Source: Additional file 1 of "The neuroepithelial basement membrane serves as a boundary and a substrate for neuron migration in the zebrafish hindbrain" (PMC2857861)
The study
The authors examine facial branchiomotor neurons, which migrate tangentially in the embryonic zebrafish hindbrain, and test how apical-basal polarity proteins (the PAR-aPKC complex) and the surrounding tissue affect that migration.

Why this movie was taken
It is part of the basic description of the neurons in live embryos, with no mutation or knockdown mentioned. The transgenic line Tg(zCREST1:memb-mRFP1) expresses membrane-targeted monomeric red fluorescent protein in branchiomotor neurons, so cell outlines and processes are bright; it is shown here in greyscale. Live confocal imaging, single panel, dorsal view. Printed labels give anterior up, posterior down, left and right as on screen, and mark the levels of rhombomeres r4, r5 and r6 (seen in the first frame, absent from the last). Filming started at 18 hours post-fertilization, one image every 6 min, played at 4 frames per second. The file has 35 frames, about 32 distinct. No clock or scale bar is visible in the frames supplied.

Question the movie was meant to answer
How do individual branchiomotor neurons move, what shapes and processes do they have, and how do they relate to neighbouring neurons and axons over time?

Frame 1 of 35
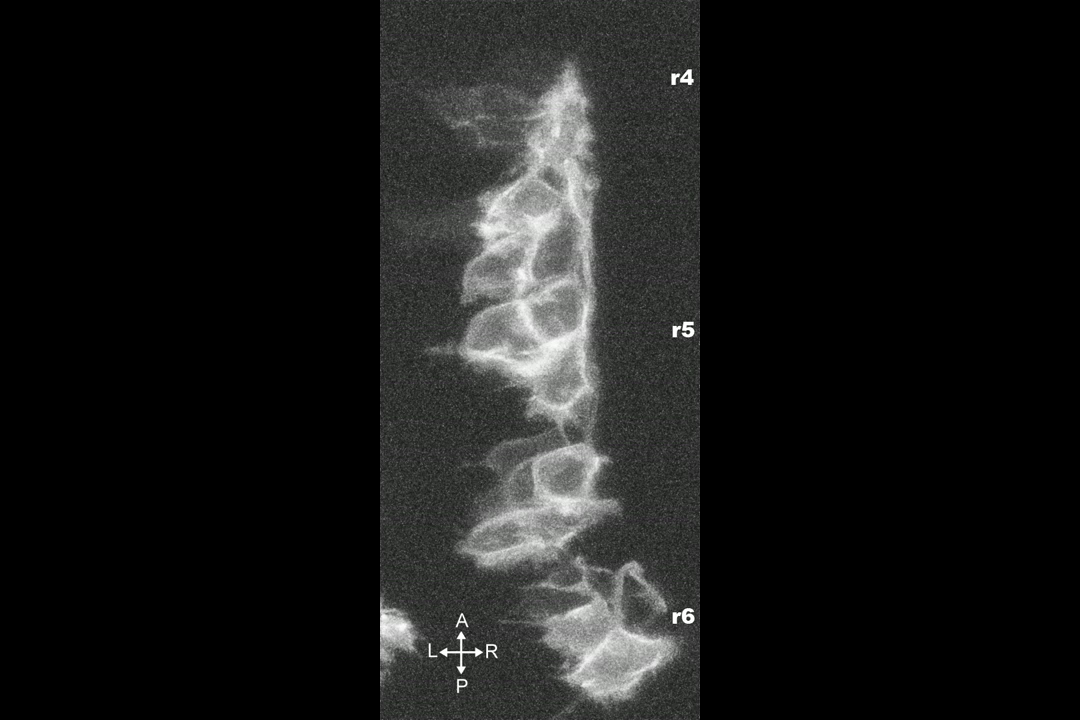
Facial branchiomotor neurons are travelling through the hindbrain from rhombomere 4, where they are known to be born, toward r6 and beyond. Each normally moves its cell body tangentially, near the ventral, basal side of the neural tube, while its axon trails back to the r4 level and exits to the head muscles. In other work, planar cell polarity proteins, chemokine signals and the surrounding neuroepithelium guide this move. The study asks what apical-basal polarity proteins and that tissue contribute; this movie supplies the unperturbed behaviour. Membrane mRFP1 outlines the motor neurons but leaves the neuroepithelium unlabelled, so the dark surroundings are packed with cells.

At 18 hours migration is already under way: somata occupy a broken stream from r4 to r6. Neurons in r5 press closely together with shared, bright borders, while those farther back form looser groups. Most are angular or elongated across the body axis, with ragged edges and fine filopodia-like processes, many pointing left, probably toward the midline if the labelled patch at the far left is the opposite population. A continuous fibre along the right edge of the r4–r5 stream is probably bundled trailing axons, in contact with several cell bodies. One frame cannot show which cells are moving.

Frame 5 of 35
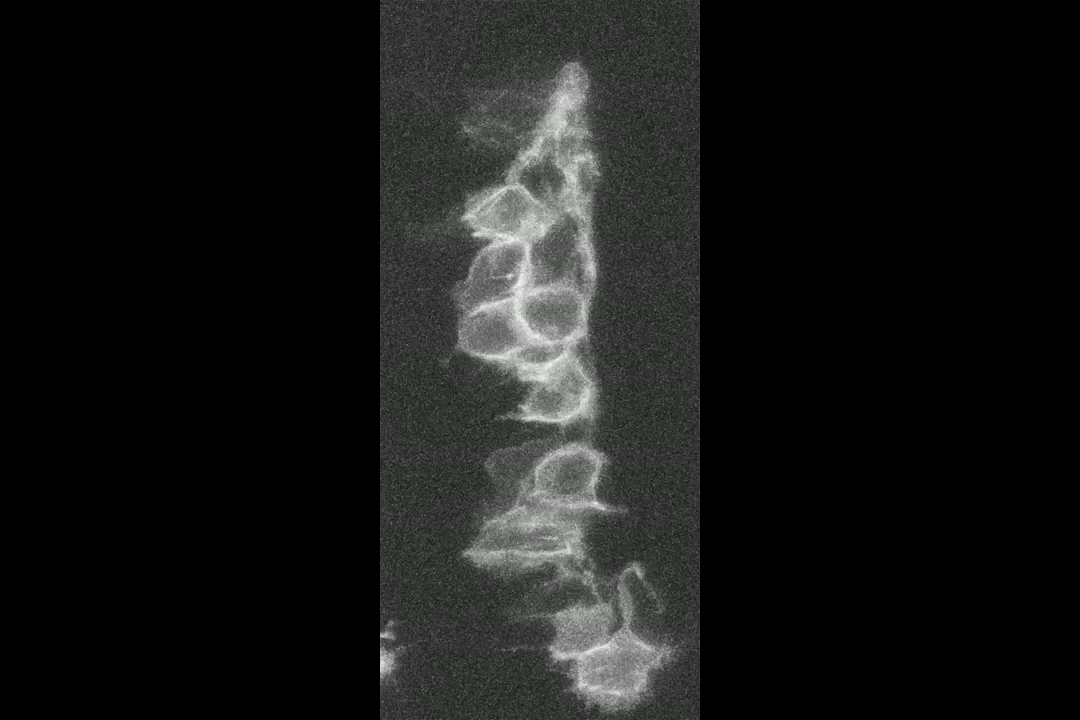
Over what is probably a single 6-min step, since the opening image is held, the neurons remodel their edges much faster than they travel. The long leftward process on an r5 neuron has largely withdrawn, while the last neuron of the r5 cluster now bears a leftward spike along its posterior edge. Such turnover probably reflects actin-driven probing of the unlabelled neuroepithelium, and these sideways protrusions need not predict the direction of travel.

Cell bodies change shape too. An r5 neuron beside the axon-like fibre has rounded up yet keeps broad contact with its neighbours, and the rearmost r6 neuron has gone from a slanted diamond to a blockier form. It retains a thin, hooked process pointing anteriorly, possibly its trailing axon. The strand bridging the r5 cluster and the group behind is no longer visible, so it either retracted or left the focal plane. Neuron order is unchanged, with no clear posterior advance yet.

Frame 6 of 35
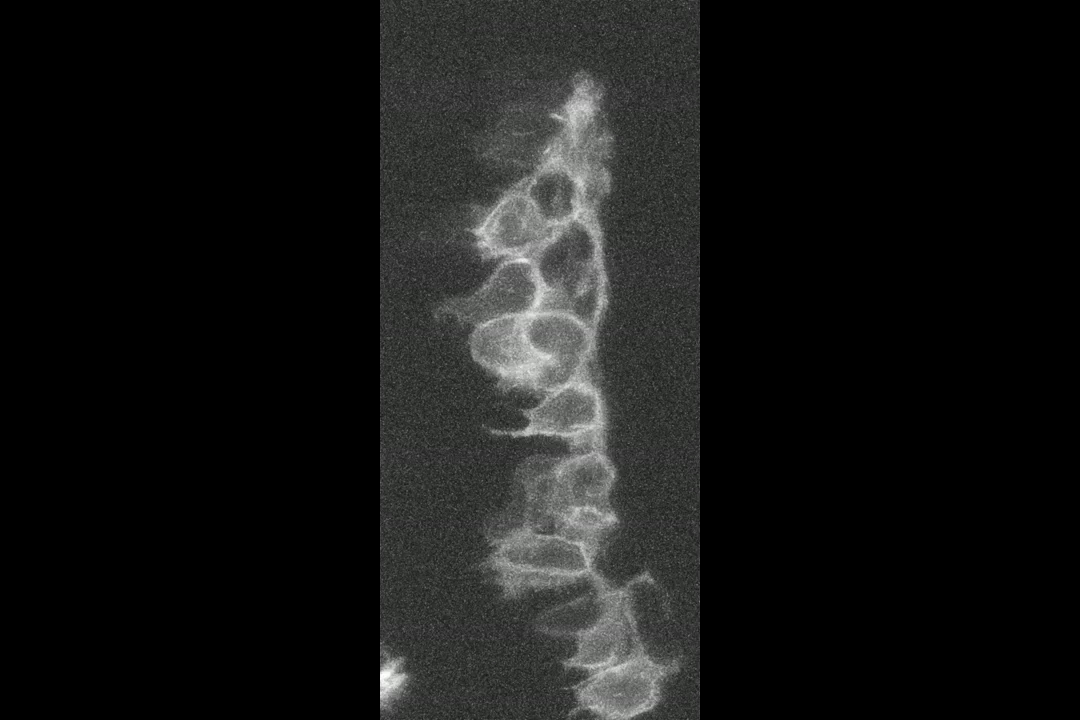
The neurons keep reshaping against one another while staying in place within the stream. All of them, with the fibre and the opposite-side patch, shift posteriorly together, so this is mostly embryo or stage movement, not migration.

Relative to its neighbours, one medial r5 neuron changes most. Its broad body tapers into a leftward process within a single interval, while its opposite side stays pressed against neighbouring labelled cells. The neuron just behind it loses its angular corner and becomes ovoid. Local actomyosin contraction paired with protrusion could produce such switches, though the cause is not visible here. The last r5 neuron extends its leftward spike further, so this protrusion lasts beyond one interval without carrying the soma along.

Labelled membrane again spans the gap behind that neuron, beside the fibre, through regrowth or a change of focal plane. In r6, the rightward spike has gone and the anterior hooked process has changed shape, while the rear neurons keep their order and contacts.

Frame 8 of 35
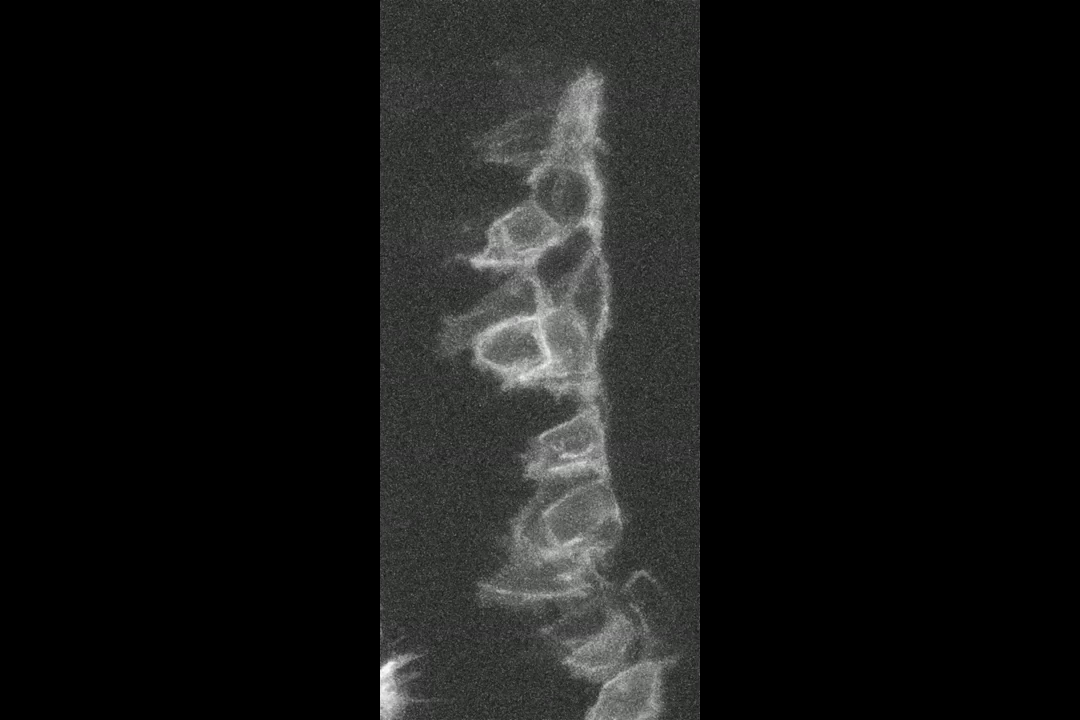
The middle of the stream now gives the first convincing sign of posterior migration. The last r5 neuron moves back by roughly half its own body length over about 12 min, opening a gap behind the r5 cluster, and the neurons just posterior to it shift the same way. The cluster, the hooked r6 process and the opposite-side patch stay nearly level, so whole-embryo drift cannot explain this. The advancing neuron keeps its flank against the axon-like fibre, which still spans the gap, so the fibre could serve as a substrate, though contact alone does not prove it.

That neuron's leftward spike shortens and disappears as the soma advances, strengthening the view that sideways processes need not set direction. Farther forward, a medial neuron throws out a broad leftward sheet, which collapses within one interval to a narrow process along its posterior edge, probably through rapid actin turnover. The overlapping pair in r5 now lies side by side along a straight border, by rearrangement or a change of focal plane.

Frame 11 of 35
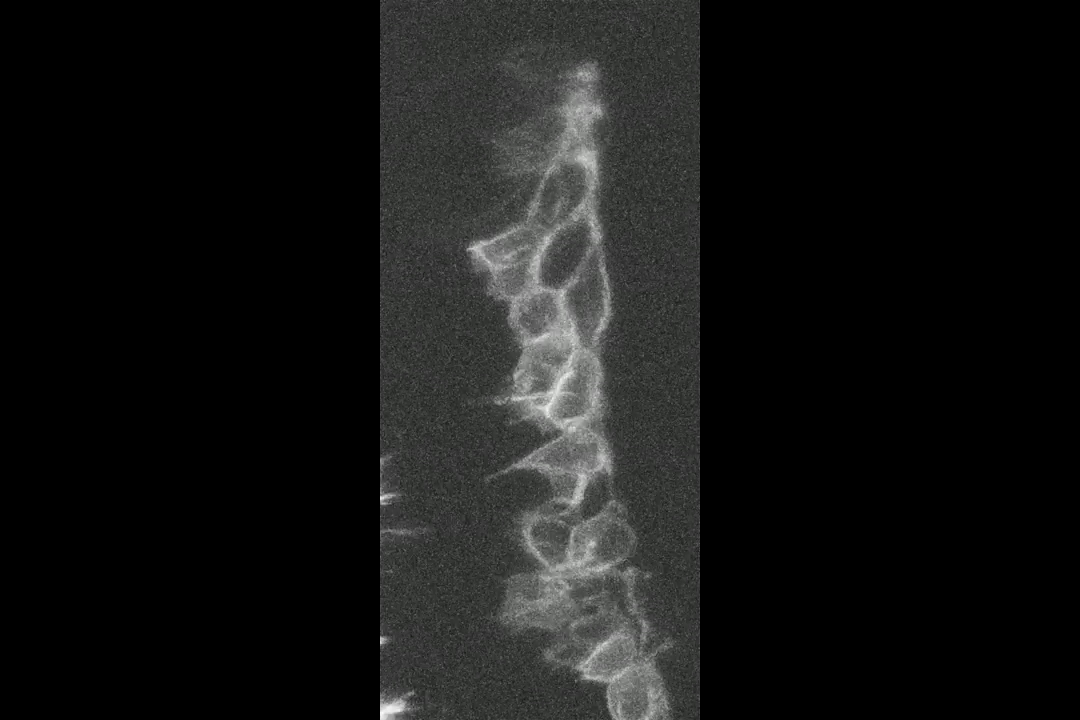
The r5 neurons now follow the neuron that left them, closing the gap behind it. Over about 18 min the rear pair of the cluster moves back by roughly half a cell length while staying pressed together along a bright shared border. The neuron they follow advances less and the rearmost r6 cells stay nearly level, so this is real migration, uneven in time. The pair travels beside the axon-like fibre, so traction on the fibre, on each other or on unlabelled neuroepithelium could all contribute.

Farther forward, the stream narrows: a medial neuron withdraws its broad leftward protrusion and rounds up, and neurons near the fibre lengthen along the body axis.

The neuron being followed regrows a long leftward spike with little advance, again separating such protrusions from soma travel. It also grows a short, stout process from its posterior edge toward the r6 group, the direction of migration; in other work most filopodia of neurons in r5 and r6 lie on the posterior side (PMC4798406). More processes appear from the opposite side, pointing toward this stream, which supports the midline lying between. In r6, two overlapping cells now sit side by side, and the hooked process has straightened.

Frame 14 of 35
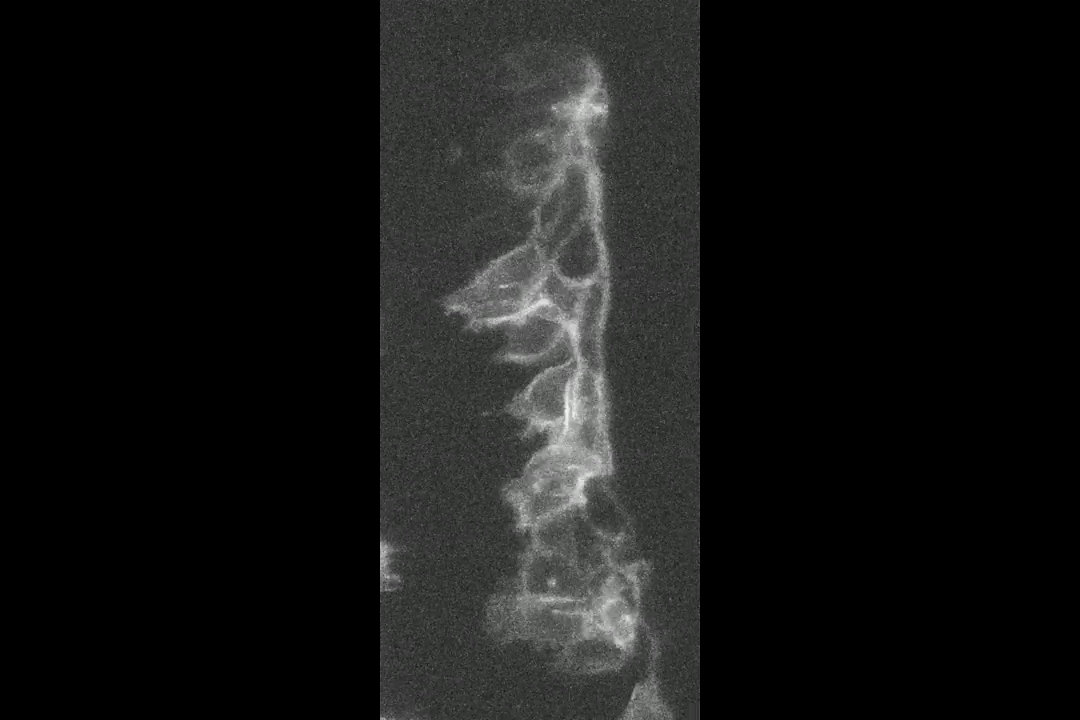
The r5 neurons are sorting into two populations by shape. Those against the axon-like fibre become long and thin, parallel to the route, while their medial neighbours widen leftward into wedges. Between them, short oblique contacts straighten into a long, bright border along the body axis, which suggests strong adhesion or tension, although overlapping membranes would also look bright. The largest wedge enlarges and sends its tip probably toward the midline, so the narrowing noted earlier was temporary. Gaps open between wedges that had been pressed together, yet each stays anchored at its fibre-facing side.

The neuron behind them withdraws its long medial spike within one interval and becomes compact, but keeps its stout posterior process against the r6 group. Its soma then fills out along that process: the posterior margin reaches the r6 cells while the anterior margin moves back only slightly, so the cell lengthens more than it travels. Spike withdrawal again comes first, but here a protrusion in the direction of migration marks where the soma goes, though whether it pulls is not visible.

The rearmost neuron is leaving the field, trailing a thin anterior process that may be its axon. Near r4, a rounded soma becomes clearer, either joining the stream or entering focus.

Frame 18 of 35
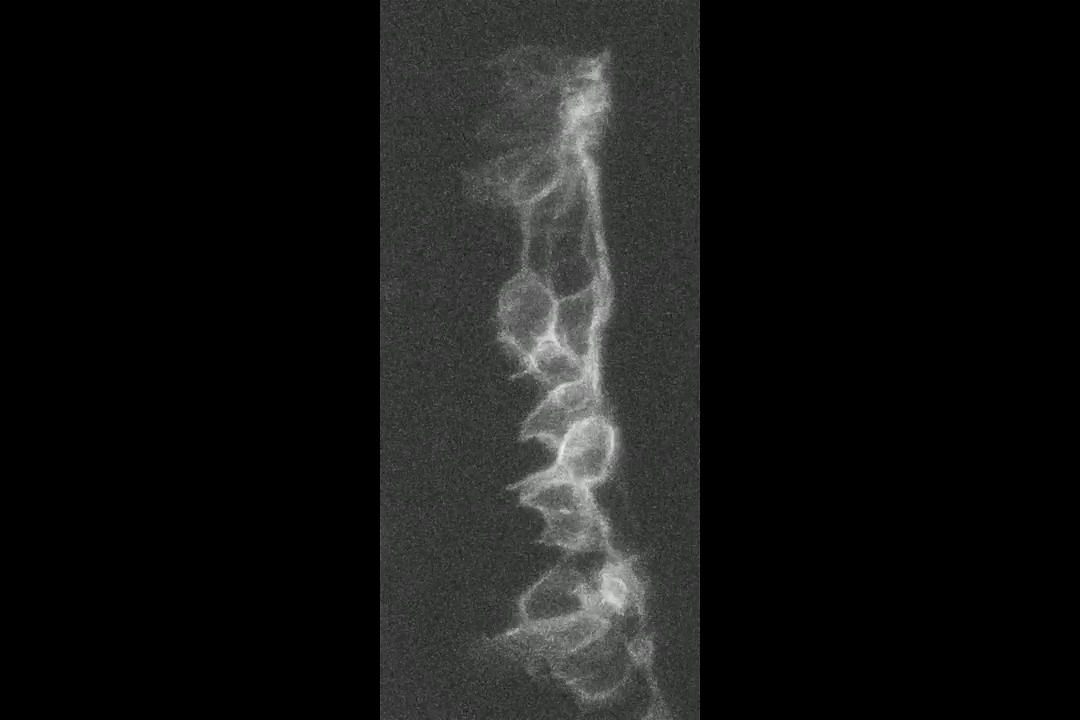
The two shapes described last time prove to be passing states of motile cells rather than lasting populations. The largest medial wedge draws in its leftward tip step by step over about 24 min and rounds into an oval soma beside the stream, shifting back only slightly. Thin membrane strands run from its front toward r4, possibly its trailing axon. The neuron behind it also becomes compact and stays pressed against it.

Along the fibre, the slender neuron shortens and its soma collects at the posterior end as a bright oval. Its long border with the adjacent wedge is lost within one interval, so that contact was not a stable adhesion. Rear contraction could drive such shortening, though the force is not visible.

Farther back, the neuron that had met the r6 group advances, then holds while medial r6 cells part from it posteriorly, leaving a strand across the gap. Against this flow, a compact, bright lateral r6 soma moves forward by more than half its length, mostly in the first two intervals, while the r4 end stays nearly level, so this is not drift. It may be stepping back temporarily or pulled by an attached process, or it may not be a facial neuron: isl1-driven lines also label r6-born efferents (PMC5055392). The rearmost soma exits the field, leaving a thin, swollen process behind, consistent with a trailing axon.

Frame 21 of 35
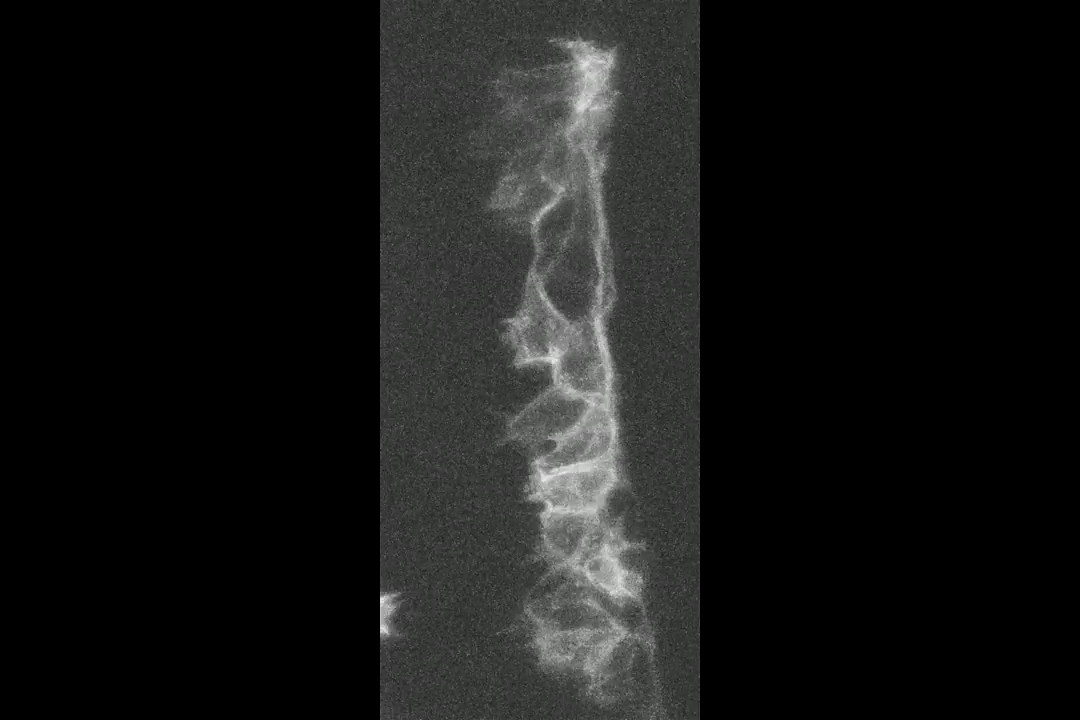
Several r5 neurons advance together, keeping their order and closing the gap to the r6 group. The bright oval soma at the end of the axon-like fibre leads the remodelling: within one interval it spreads medially into a wedge, then broadens into a block across the stream, ending about half a cell length farther back. The two neurons in front follow it. The r4 end and r6 cells shift slightly forward, so drift cannot explain this.

The leading neuron's anterior border becomes a straight, bright line against its follower, suggesting close apposition, though overlapping membranes would also look bright. The bright fibre now reaches farther back beside these somata, as expected if their trailing axons lengthen with them.

The rounded medial neuron becomes a teardrop, then angular, moving back modestly. A strand still runs from its tapered front toward r4, supporting the trailing-axon reading and showing that rounding was temporary. A spiky labelled edge entering medially at the r6 level probably belongs to the opposite population, helped partly by sideways drift.

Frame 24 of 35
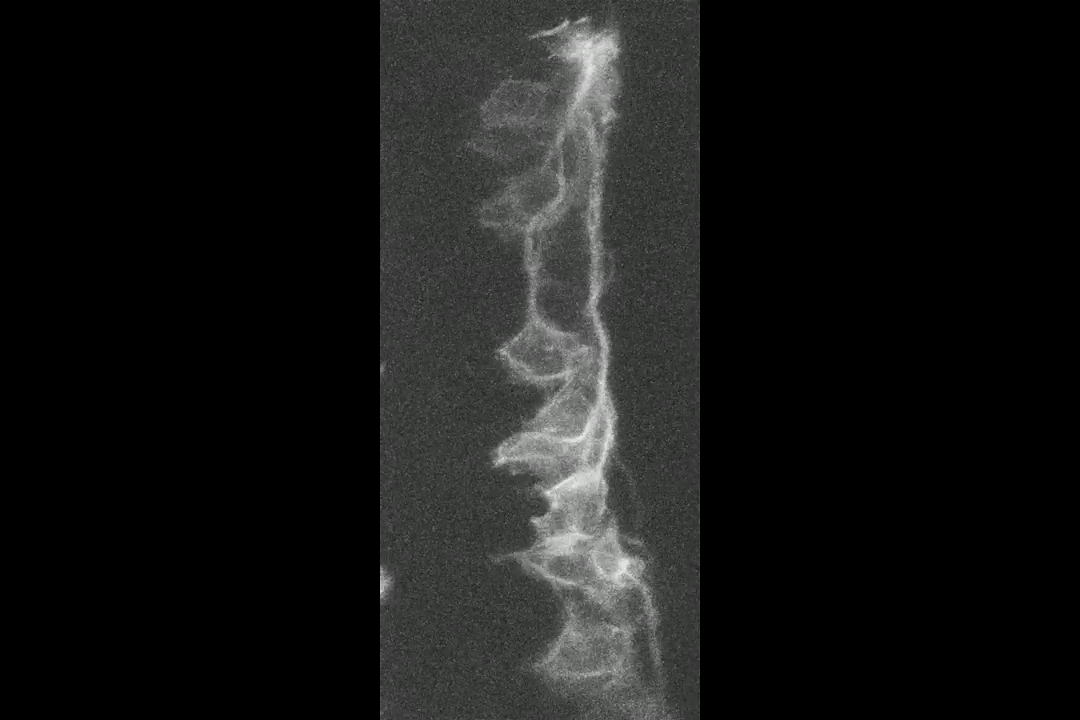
The migrating neurons now show more clearly how their somata separate from their trailing processes. The medial teardrop neuron rounds its tapered front into the soma within one interval, then moves back over the next two. The strand joining it to r4 becomes longer and straighter while the r4 end shifts forward, so part of that lengthening may be tissue stretch or drift. This strengthens the axon reading, and the neuron now keeps only slight contact with its lateral neighbours.

In the cluster behind, the bright fibre splays into separate membranes that continue along the curved front of a wedge-shaped neuron and into the front of the next soma, as expected if it contains these cells' own axons. The wedge extends a blunt medial process step by step, while the next soma moves back slightly.

In r6, a gap opens behind the bright lateral cell, and rear labelled membrane leaves the field. A thin lateral strand crosses the gap, possibly the axon of a departed neuron. Two faint somata near r4 become better outlined, by arrival or focus.

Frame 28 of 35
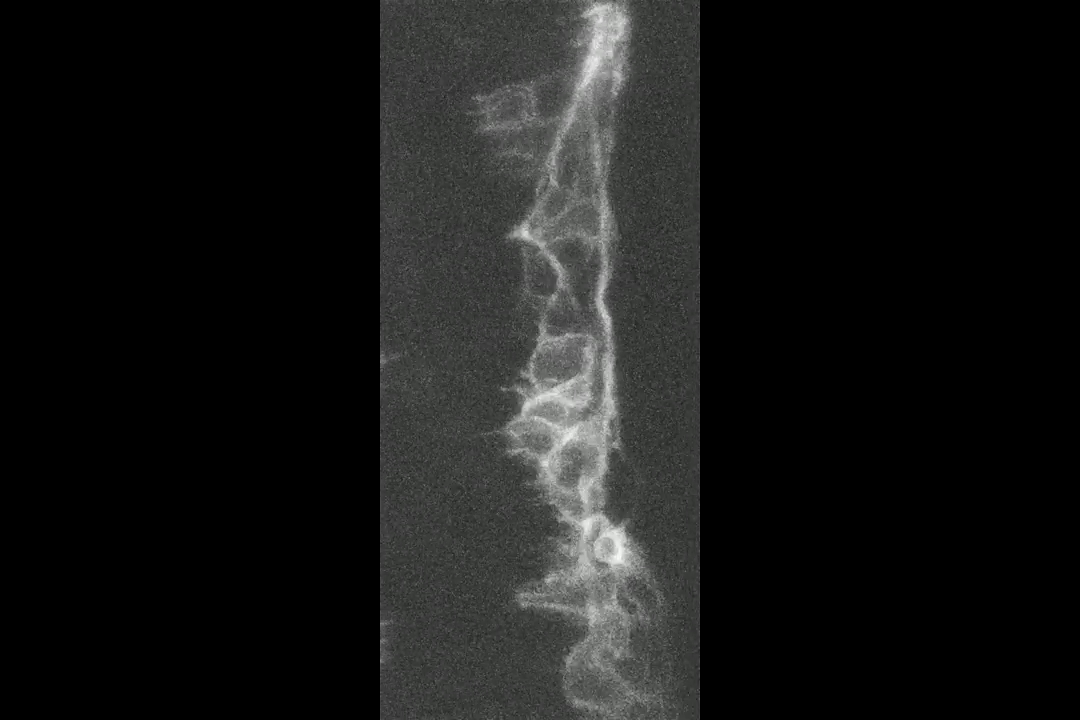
The stream lengthens at its rear while its middle packs together. The rearmost visible soma moves back by about half a cell length, mostly in the last two intervals, although the r4 end shifts slightly forward. Labelled membrane still links it to the neurons ahead.

The wedge's curved front straightens into a bright transverse border; its medial process splays, tapers, then withdraws, leaving a fine filopodium. Meanwhile the neuron ahead rounds up, and the cluster changes from stacked wedges into staggered, overlapping somata, including a round one against the fibre. Neighbour exchange fits, though a focus shift could reveal hidden cells.

Behind them, neurons taper into a narrow waist, then a bright transverse contact gives way to a compact, ring-like lateral soma, probably the bright cell seen earlier.

Near the front, faint somata fill the gap behind r4, by arrival or focus. The strand there now bends along their borders, so it may include follower-cell membrane as well as the proposed axon.

